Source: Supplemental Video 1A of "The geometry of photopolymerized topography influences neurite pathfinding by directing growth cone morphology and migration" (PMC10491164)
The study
The authors photopolymerize methacrylate surfaces carrying zigzag channels of set turn angle and depth, and study how sensory neurites of neonatal mice behave at the turns.

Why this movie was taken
To watch growth cones live in the channels. The cell is a replated dorsal root ganglion neuron from a Pirt-GCaMP3 mouse (postnatal day 3-5), cultured for 18 h before imaging. GCaMP3 is a genetically encoded calcium indicator; here its fluorescence (grey) also makes the neurite and growth cone visible. Single panel. If part A, the channel is 8 µm deep with a 120° interior angle; channels are 20 µm wide with sloped edges. Methods state one image every 15 s for 1.5 h. The printed clock runs 00:00 to 01:20 "min", probably hours:minutes, so the interval between movie frames is uncertain. Scale bar 20 µm.

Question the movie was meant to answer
How does the growth cone behave over time when it meets the channel's ridge and turn?

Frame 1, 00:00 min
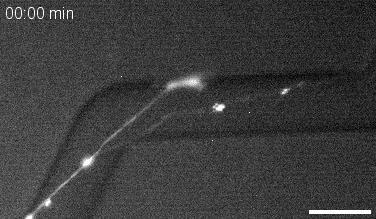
A regenerating sensory neurite is being asked to steer by surface shape alone. Its growth cone probes the substrate with actin-rich filopodia and lamellipodia; adhesions let retrograde actin flow pull against the surface, and microtubules follow to consolidate new shaft where traction holds. Calcium helps set this balance in growth cones generally. A stiff microtubule bundle and shaft tension favour straight growth, so a sharp turn pits the neurite's persistence against the cost of climbing a sloped ridge. The movie tests whether the cone turns, stalls, retracts or crosses.

At the start, the neurite has already entered the bend and met the outer ridge. Its shaft runs nearly straight across the channel, passing close to the inner corner rather than following the outer wall, which suggests it is under tension and anchored mainly near its tip. The cone, roughly 12 µm long, lies on the dark band of the sloped edge and bends toward the next channel segment, so reorientation has probably begun. Its blur may mean it sits higher on the slope. Bright swellings along the shaft are probably varicosities, where GCaMP3-filled cytoplasm is thicker; one frame cannot separate volume from calcium. A fainter, beaded process inside the bend may be another neurite that has already turned.

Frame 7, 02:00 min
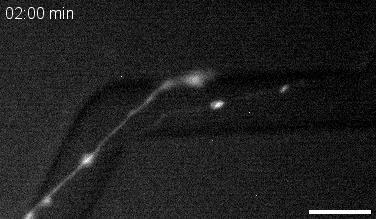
The growth cone is holding at the ridge and shifting its weight into the turn: its leading margin probes along the outer slope toward the next segment while the rear begins to narrow. The bright, elongated cone has become a rounder body with a faint veil ahead, reaching roughly 3 µm farther by the middle of the interval and then persisting. The rear tapers into a bent neck, continuous with the shaft. Cytoplasm has probably moved into the front as actin protrudes, with microtubules perhaps starting to consolidate the neck, but focus drift blurs this and could exaggerate both changes.

The shaft still cuts straight across the bend and its main varicosity stays in place, so there is no sign of retraction or lost anchorage. Brightness rises and falls across the whole field, so it cannot be read as a calcium signal. The clock has passed 01:20 in steps of 20, so it more likely reads minutes:seconds; two minutes would suit such a small protrusion.

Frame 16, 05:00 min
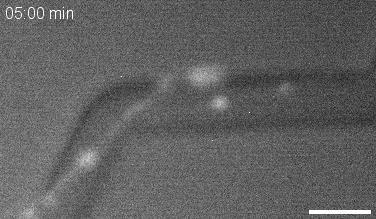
The growth cone is creeping along the outer ridge into the next segment, neither stalling completely nor pulling back. Its brightest mass moves about 2-3 µm along the new direction, mostly in the second half of the interval, while the bend in its neck and the varicosities behind it stay almost in place. The cone therefore seems to be drawing away from a held bend. That fits adhesions at the front giving traction while new neurite forms behind, rather than the whole shaft sliding forward.

The cone looks wider and the neck almost broken, but stationary varicosities blur too, so focus loss explains much of this; neither lamellipodial spreading nor a severed neck can be inferred. The cone still lies over the sloped edge, with no clear move onto the plateau. The shaft keeps its straight path across the bend, so steering is probably confined to the tip. The brighter background again rules out reading calcium from GCaMP3.

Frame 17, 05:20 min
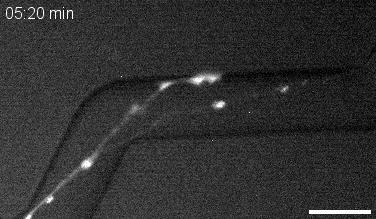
The growth cone is holding its new course along the outer ridge, and its link to the shaft is intact. As focus returns, a thin, continuous neck runs from a bright swelling at the bend to a slender cone about 10 µm long, with two bright lobes lined up along the slope. The broad cone and near-broken neck at 05:00 were therefore mostly defocus. Its front shows no clear advance in these 20 seconds.

The neurite makes most of its turn at that swelling, where the shaft meets the slope. This is probably an anchored point that holds the bend while the cone pulls beyond it. Microtubules have probably entered the neck, though GCaMP3 cannot show them. The cone and the beads inside the channel are both fairly sharp, which argues weakly against a high climb.

The faint process past the inner corner now links to beads farther along, supporting a second neurite that has already turned.

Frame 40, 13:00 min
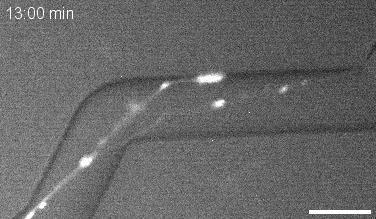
The growth cone has slowed to a near-pause on its new course and is compacting rather than spreading. Its front gains only about 1 µm in nearly eight minutes while its rear draws forward about 2 µm. It now looks like one smooth spindle, but the signal there is saturated, so I cannot tell whether the two lobes have truly merged. The swelling at the bend slips about 1 µm backward between roughly 07:00 and 11:00 and then returns, so the neck ends slightly longer. This fits a cone pulling its rear in behind weak protrusion, with the bend anchored by somewhat elastic attachments; filopodia, if present, are too dim to see. The cone stays on the sloped edge, with no crossing.

The shaft behind is not static. A small varicosity near where the shaft enters view creeps about 3 µm backward, away from the cone, while the large one nearby only shifts briefly, kinking the shaft, and settles back. The creep is probably slow movement of a cytoplasmic bulge or organelle cluster, not whole-neurite retraction. The kink argues against uniformly high tension in the shaft, which I inferred at the start.

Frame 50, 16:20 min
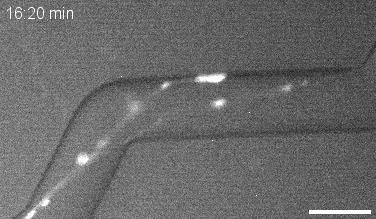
The growth cone is still paused on the outer slope, holding its new direction without gaining ground. Its spindle looks slightly longer and thinner, but its front shifts by only about half a micrometre, too little to call advance. The swelling at the bend stays put and the neck still joins it to the cone, so the turn remains anchored. There is no sign of climbing or retraction.

The shaft behind is more mobile than the tip. Its large varicosity wavers by 1-2 µm, and at the end it sits rounded and to one side of the shaft line. That stretch is probably loosely attached and slack enough to flex, although a bulge shifting around the microtubule bundle could look similar. A fainter swelling just ahead becomes more distinct, perhaps from local cytoplasmic accumulation, though defocus could contribute.

The small varicosity nearer the entry has stopped creeping backward and ends slightly forward, which further weakens the case for whole-neurite retraction.

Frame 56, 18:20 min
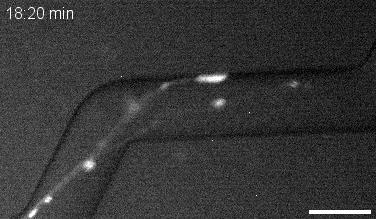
The growth cone remains paused on its new course along the outer slope, while the neurite behind it keeps flexing. The spindle and the swelling at the bend stay within half a micrometre of where they were, so the turn still holds without advance, climbing or retraction.

The shaft's large varicosity crosses from the outer to the inner side of the shaft line, ending about 2.5 µm away, and the shaft bends with it. This favours a flexible, weakly attached stretch over a bulge merely shifting around the microtubules. The two varicosities near the entry end about 1 µm forward, so the proximal shaft may be feeding slack toward the anchored bend and bowing sideways; this remains a guess.

Farther along the channel, a bead on the probable second neurite jumps about 2.5 µm, over half of it within the first 20 seconds and the rest by 17:20, then holds. That is fast for neurite growth, so transport of the bead or movement of a loose process is likelier.

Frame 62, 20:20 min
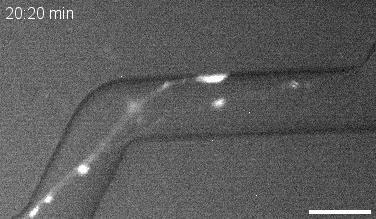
The growth cone remains paused on the outer slope, while a bulge of cytoplasm or cargo travels back along its shaft. The cone's front and rear and the swelling at the bend hold to within about half a micrometre. Its inward-facing side looks slightly fuller, perhaps from cytoplasm redistributing there, but this does not become a protrusion. The turn is being maintained without measurable elongation, climbing or retraction.

After a brief outward waver, the shaft's large varicosity shifts about 2.5 µm backward, mostly after 19:00, following the line of the proximal shaft. The two smaller varicosities nearer the entry do not follow and end slightly forward, narrowing the gap. Sliding along the neurite therefore explains this better than whole-shaft retraction, although local shortening could contribute. The pace is much slower than typical fast axonal transport, so an organelle-filled bulge creeping along is plausible. This tempers my last note: flexing and sliding bulges probably coexist.

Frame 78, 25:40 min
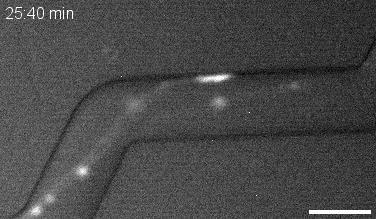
The growth cone makes one small gain along the outer slope and then stalls again. By about 23:00 its front has reached roughly 1 µm farther while its rear holds, stretching it into a slimmer, pointed spindle. The extra length persists to 25:40, so weak protrusion probably continues without enough traction to draw the rear forward. The inward fullness I noted has gone without becoming a branch.

The shaft, its varicosities and the second neurite's beads all blur and fade together, whereas the cone stays crisp and the ridge edge sharpens. A rise in the focal plane best explains this, so the fading is not a fall in calcium. It also suggests that the cone sits higher on the slope than the rest of the neurite, which weakens my 05:20 argument against a high climb; still, it has not crossed.

The large varicosity wavers by 1-2 µm with little net displacement, so its backward slide was not sustained.

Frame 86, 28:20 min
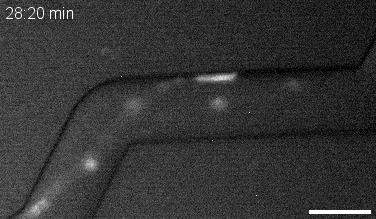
The growth cone makes another small gain along the outer slope while its rear holds, so it stretches further instead of hauling the neurite forward. Its tip ends about 2 µm ahead, building up between about 26:00 and 27:40, and stays there. The focal plane rises again over the same period, so defocus could account for a small part of this. The cone lies straight along the ridge and has not crossed; protrusion probably still exceeds the traction available to move its rear.

The shaft's large varicosity jumps about 2.5 µm toward the bend, then shifts toward the inner side and holds. Meanwhile, the leading small varicosity near the entry slides about 2 µm backward and nearly joins its neighbour. Opposite movements favour bulges of cytoplasm or cargo travelling independently along the neurite over whole-shaft motion, with some local flexing.

The shaft reappears sharp and then fades again, with the cone distinct throughout. This supports focal drift over a GCaMP3 calcium change and a cone sitting higher than the shaft.

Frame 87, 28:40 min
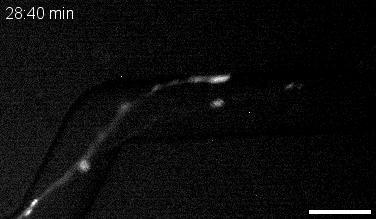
The neurite has lost no ground: the cone keeps the gain it had made by 28:20, and the turn still holds. In these 20 seconds the whole specimen is displaced in view by about 2-2.5 µm toward the entry side, and debris on the plateau, the side walls and the next turn all go with it. The cone's tip, the swelling at the bend, the neck beads and the varicosities shift by a similar amount, so relative to the channel each holds to within about half a micrometre. This is neither retraction nor recoil of a slack neurite; the shift probably came with refocusing. Because the tip keeps its place now that the shaft is sharp again, its advance at 28:20 was mostly real.

The second neurite's near bead does not share the displacement, which would place it about 2 µm farther along its process relative to the channel. It may have slid, but a single step during a refocus is weak evidence.

The shaft is continuous from the entry through the bend to the cone, so the blurring hid no break. The cone, about 12-13 µm long, shows a bright front and a dimmer rear lobe again, so the two lobes I could not separate at 13:00 probably persisted.

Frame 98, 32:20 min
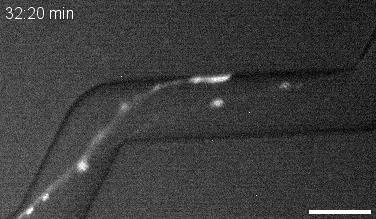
The growth cone is paused again on its turned course, while a bulge moves forward inside the shaft behind it. The cone's tip and rear, its two lobes, the neck and the swelling at the bend all hold to within about half a micrometre. The gain made by 28:20 is therefore kept but not extended. The next turn lies about 40 µm ahead, so the cone is unlikely to be pausing because it has met it.

Near the entry, the leading small varicosity travels about 4 µm toward the bend, nearly half of it in the last 40 seconds, as its neighbour and the large varicosity stay within about 1 µm. This adds to the case for bulges moving independently, probably cytoplasm or clustered cargo, though local shaft stretching remains possible. Supply may therefore continue without elongation.

One distal bead in the second neurite creeps about 1.5 µm backward. The whole field brightens, so calcium remains unreadable.

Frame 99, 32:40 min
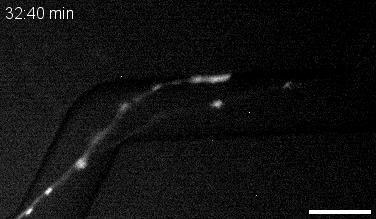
The growth cone stays paused and anchored on its turned course while a bulge continues forward in the shaft behind it. The cone's tip, its two lobes, the neck and the swelling at the bend hold to within about half a micrometre, so the cone neither advances, retracts nor climbs.

Near the entry, the leading small varicosity moves another 2 µm or so toward the bend in 20 seconds, roughly twice its recent pace, while its neighbour stays put. The large varicosity shifts only about 1 µm, mostly toward the outer side. This strengthens the case for independent movement, probably of an organelle cluster or cytoplasmic bulge. About 0.1 µm/s is still slower than typical fast axonal transport, and local stretching remains possible.

The faint process past the inner corner is visible again, leading toward the second neurite's near bead; whether it is a separate neurite or a branch is unresolved. The whole field dims, so GCaMP3 gives no calcium reading.

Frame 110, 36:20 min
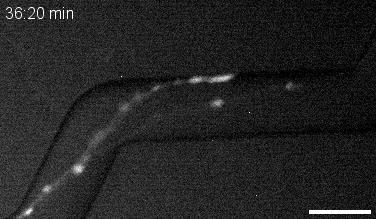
The growth cone gains little while the shaft behind it flexes more. The tip ends roughly 1 µm farther along the outer slope, a gain reached by about 34:40 and then kept, while the rear, the neck and the swelling at the bend stay put. The cone therefore stretches slightly, and its front and rear lobes separate more clearly, but changing focus could account for part of this. It has not crossed.

The small varicosity stops its forward run and shifts about 1 µm toward the outer side by 33:20. After 34:40 the large varicosity moves nearly 2 µm backward and slightly inward, leaving a sharper kink between them, while the entry varicosity holds. A slack, weakly attached stretch bowing between firmer points would explain this, probably with some bulge sliding. It adds flexing to the independent transport I favoured at 32:40. Because the cone and bend do not follow, this is not whole-neurite retraction.

The channel edges sharpen as the shaft blurs, again consistent with a cone sitting higher.

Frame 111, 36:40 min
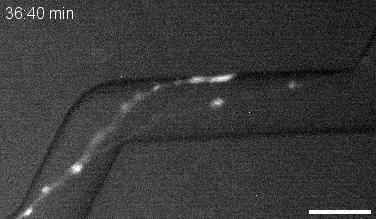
The growth cone is still paused on its turned course, anchored at the bend, and it keeps the small gain made by 34:40. Its tip, rear, neck and the swelling at the bend all hold to within about half a micrometre, so the cone neither advances, retracts nor crosses the ridge. Its two lobes remain separated by the same dimmer gap once the brighter background is allowed for, so the cytoplasm inside the cone has not visibly redistributed.

The large varicosity shifts less than 1 µm toward the outer side, within its usual waver, and the shaft keeps its kinked path. The second neurite's far bead moves about 1 µm away from the bend while its near bead and the channel walls stay put. Slow cargo movement or a loose process could explain this, but I would not call one bead's shift growth. The whole field brightens, leaving GCaMP3 unreadable for calcium.

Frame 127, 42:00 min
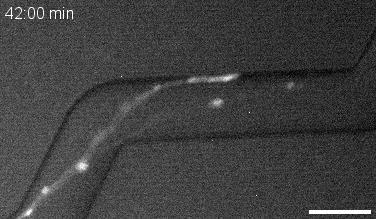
The growth cone inches forward along the outer slope and stretches, while the neurite behind it flexes without being pulled along. Its tip gains about 1.5 µm by 39:20 and keeps it, whereas the swelling at the bend stays put. The cone's bright rear reaches slightly farther back, so it is now a thinner, more continuous streak of roughly 16 µm. Weak protrusion with little rear advance probably accounts for the forward part; redistributed cytoplasm or focus could account for the rest. It has not crossed the ridge.

The large varicosity, nearly still until 39:20, moves about 3 µm toward the bend by 40:20, then about 2.5 µm toward the inner side by 41:00, and holds. The shaft first straightens, then kinks at the varicosity, while both varicosities nearer the entry stay in place. Forward sliding followed by inward bowing of a loosely attached stretch fits this best. Because cone and bend do not respond, the bend probably isolates the tip mechanically from these movements.

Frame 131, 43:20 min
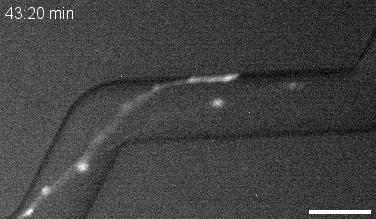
The growth cone is paused again, and the neurite has stayed in its new arrangement. Over these 80 seconds the cone's tip, its rear and the swelling at the bend all hold to within about half a micrometre. The gain made by 39:20 is therefore kept, but not extended, and the cone neither retracts nor crosses the ridge. Adhesions along the slope probably hold this position, with protrusion and retrograde actin flow nearly in balance, though neither can be seen directly.

The shaft is quiet too. The large varicosity stays on the inner side where it settled at 41:00, and both varicosities nearer the entry hold, so the kinked path persists without springing back. The shaft's movements therefore seem to come in short episodes separated by rests, which suits intermittent cargo movement or flexing better than a steady pull from the cone.

In the second neurite, the faint far bead shifts under 1 µm away from the bend by 42:40, too little to call growth.

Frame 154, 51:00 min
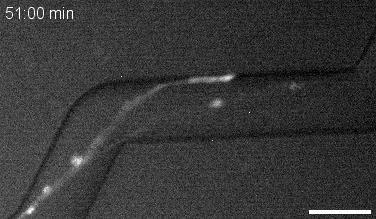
The growth cone gives back its last small gain while staying on its turned course, so it is now testing the slope without net progress. The tip nearly holds until about 47:00, then slips back gradually, ending roughly 1 µm behind with a blunter front. The rear and the bend stay put, so only the leading edge has withdrawn. Retrograde actin flow probably briefly outpaced protrusion or a front adhesion let go, though a focus shift could hide part of a thin tip. The cone has neither collapsed nor crossed the ridge.

The shaft rests in its kinked path until 49:40. By 51:00 the large varicosity has moved about 2 µm toward the outer side, and the shaft beneath has straightened, while both varicosities nearer the entry barely move. An inward bow releasing elastically would explain this. The varicosity now sits slightly off the shaft line, so it may also be a lopsided bulge that rolled around the shaft.

The faint process past the inner corner shows again, seeming to converge on the shaft, which keeps a branch possible.

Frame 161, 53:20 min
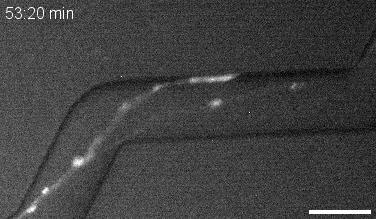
The growth cone remains on its turned course, with the bend still anchored and no crossing. Its front tapers to a point again but reaches at most about half a micrometre beyond the blunt end at 51:00, and its rear stays put. The swelling at the bend and the shaft sharpen over the same period, yet the tip does not return to its earlier place, so the withdrawal I described was probably mostly real and not a thin tip lost to defocus.

The shaft's large varicosity moves less than 1 µm, lying back in line with the shaft within the first 20 seconds. From about 52:00 a second swelling grows just ahead of it, toward the inner side, where the faint process meets the shaft. Its signal rises roughly one and a half times while the large varicosity's stays level, so cytoplasm or cargo is probably collecting there, although sharper focus or a small renewed kink may contribute. Both varicosities nearer the entry hold, arguing against whole-shaft sliding.

A faint strand seems to join the second neurite's two beads, supporting one continuous process that may branch from this shaft. Its origin remains unresolved.

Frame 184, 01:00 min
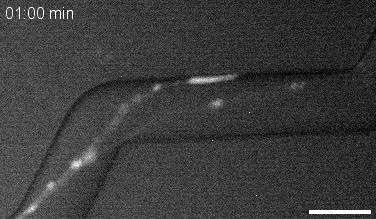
The growth cone remains paused on its turned course, so after about an hour the neurite keeps the turn without elongating further. Its tip, rear and the swelling at the bend hold to within roughly half a micrometre, so neither renewed advance nor retraction follows, and it has not crossed the ridge. Inside this fixed outline the cone's bright mass moves toward its rear: the front half dims relative to the back, which becomes the brightest part and leaves a thin, faint front. Cytoplasm or organelles have probably drawn back from the leading part, as would suit a stalled cone; a local calcium change cannot be excluded with GCaMP3 alone.

The shaft behind is more active. The leading small varicosity moves about 2 µm toward the bend, mostly by 56:00, then largely rests, while its neighbour at the entry holds. The second swelling, just ahead of the large varicosity, gains a little more signal, mostly by about 55:20, and then persists. After 58:20 the large varicosity slips 1-1.5 µm backward. These separate movements again suit cytoplasm or cargo shifting inside the neurite, with some flexing, over whole-shaft sliding.

The clock passes from 59:40 through 00:00 to 01:00, so it has simply rolled over the hour: this is 1 h 1 min.

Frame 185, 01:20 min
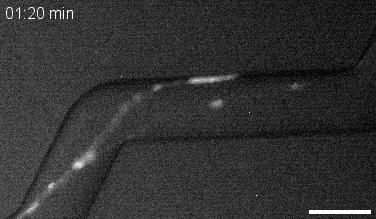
The growth cone is still paused on its turned course, and the neurite behind it is almost unchanged. The cone's tip and rear, the neck and the swelling at the bend all hold to within about half a micrometre, so the tip neither advances, withdraws nor crosses the ridge. The large varicosity shifts only about half a micrometre toward the bend, within its usual waver, and both swellings nearer the entry hold.

The clock has rolled over the hour, so this last interval is 20 seconds and the movie ends at 1 h 1 min 20 s; such stillness is unremarkable over so short a time.

Across the movie, the cone advanced fastest in the first five minutes, then gained and occasionally lost micrometre-scale steps along the outer slope. For this cell, the ridge deflects the neurite without collapsing its cone. Weak protrusion and persistent adhesion probably maintain the turn, but neither actin nor adhesions are labelled. The whole-field dimming again gives no GCaMP3 calcium reading.

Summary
The neurite steers by surface shape. Its growth cone probes the slope, adhesions probably give traction, and microtubules probably consolidate the shaft behind; none of these is labelled. At 00:00 the cone already lies on the outer ridge, bending toward the next segment. It advances fastest at first, about 5 µm by 05:20, then slows, compacting into a spindle by 13:00. Measured against the channel, the tip gains roughly 8 µm more in small steps by 43:20, while the cone stretches from about 9 to 15 µm. It gives back about 1 µm by 51:00, recovers part of it and then holds, after a total gain of about 12-13 µm. In the last minutes the cone's bright mass shifts to its rear while its outline stays fixed.

From 05:20 the bend swelling stays within about 1 µm of one place on the channel. At 28:40 the whole specimen is displaced by about 2-2.5 µm, carrying walls, debris and neurite together, so there is no slippage there. The shaft meanwhile flexes, and its varicosities shift in short episodes. Brightness follows focus and field-wide changes, so GCaMP3 gives no calcium reading.

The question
The movie answers it partly. At the ridge, this growth cone turns along the outer slope, creeps forward, pauses, and makes small gains and losses; it neither collapses nor crosses onto the plateau. Frames 00:00 to 05:20 show the redirection, 05:20 to 43:20 the slow, stretching advance, and 43:20 to the end the small loss and the hold.

First contact and the start of turning are missed, because the cone is already bending at 00:00. Filopodia are not resolved, so how it senses the ridge stays unknown. The clock runs in minutes and seconds and rolls over the hour, so the last frame is 1 h 1 min 20 s, at 20 s per frame against the 15 s in the methods. One cell with one geometry cannot show how depth or angle matters. The next turn is never reached.

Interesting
1. The cone stays on the sloped edge, often sharp when the shaft is blurred. It may have partly climbed and then settled along the ridge, with the edge offering favoured adhesion. Confidence: moderate for its position, low for its height. Confocal stacks with labelled membrane, actin and paxillin would test this.

2. The leading small varicosity ends about 7.5 µm nearer the bend in the last frame than at 28:40, while its neighbour at the entry and the cone move far less. From about 51:00 a second swelling roughly doubles in signal where the faint process meets the shaft, perhaps a branch point collecting material. Cargo or cytoplasm may keep moving forward during a pause. Confidence: moderate for independent movement, low for its contents or for a branch. Mitochondrial or vesicle labels, with a volume dye, would identify them.

3. The distal shaft, nearly straight at 00:00, gradually bows toward the outer wall, by about 1 µm at 05:20, 2.5 µm by 20:20 and 3 µm by 28:40, and stays so, although the bend remains anchored. Tension may relax as the shaft lengthens between anchored points. Confidence: low to moderate, because a lopsided, often blurred swelling lies there. Laser-cutting the shaft and watching recoil, with substrate beads as references, would test this.

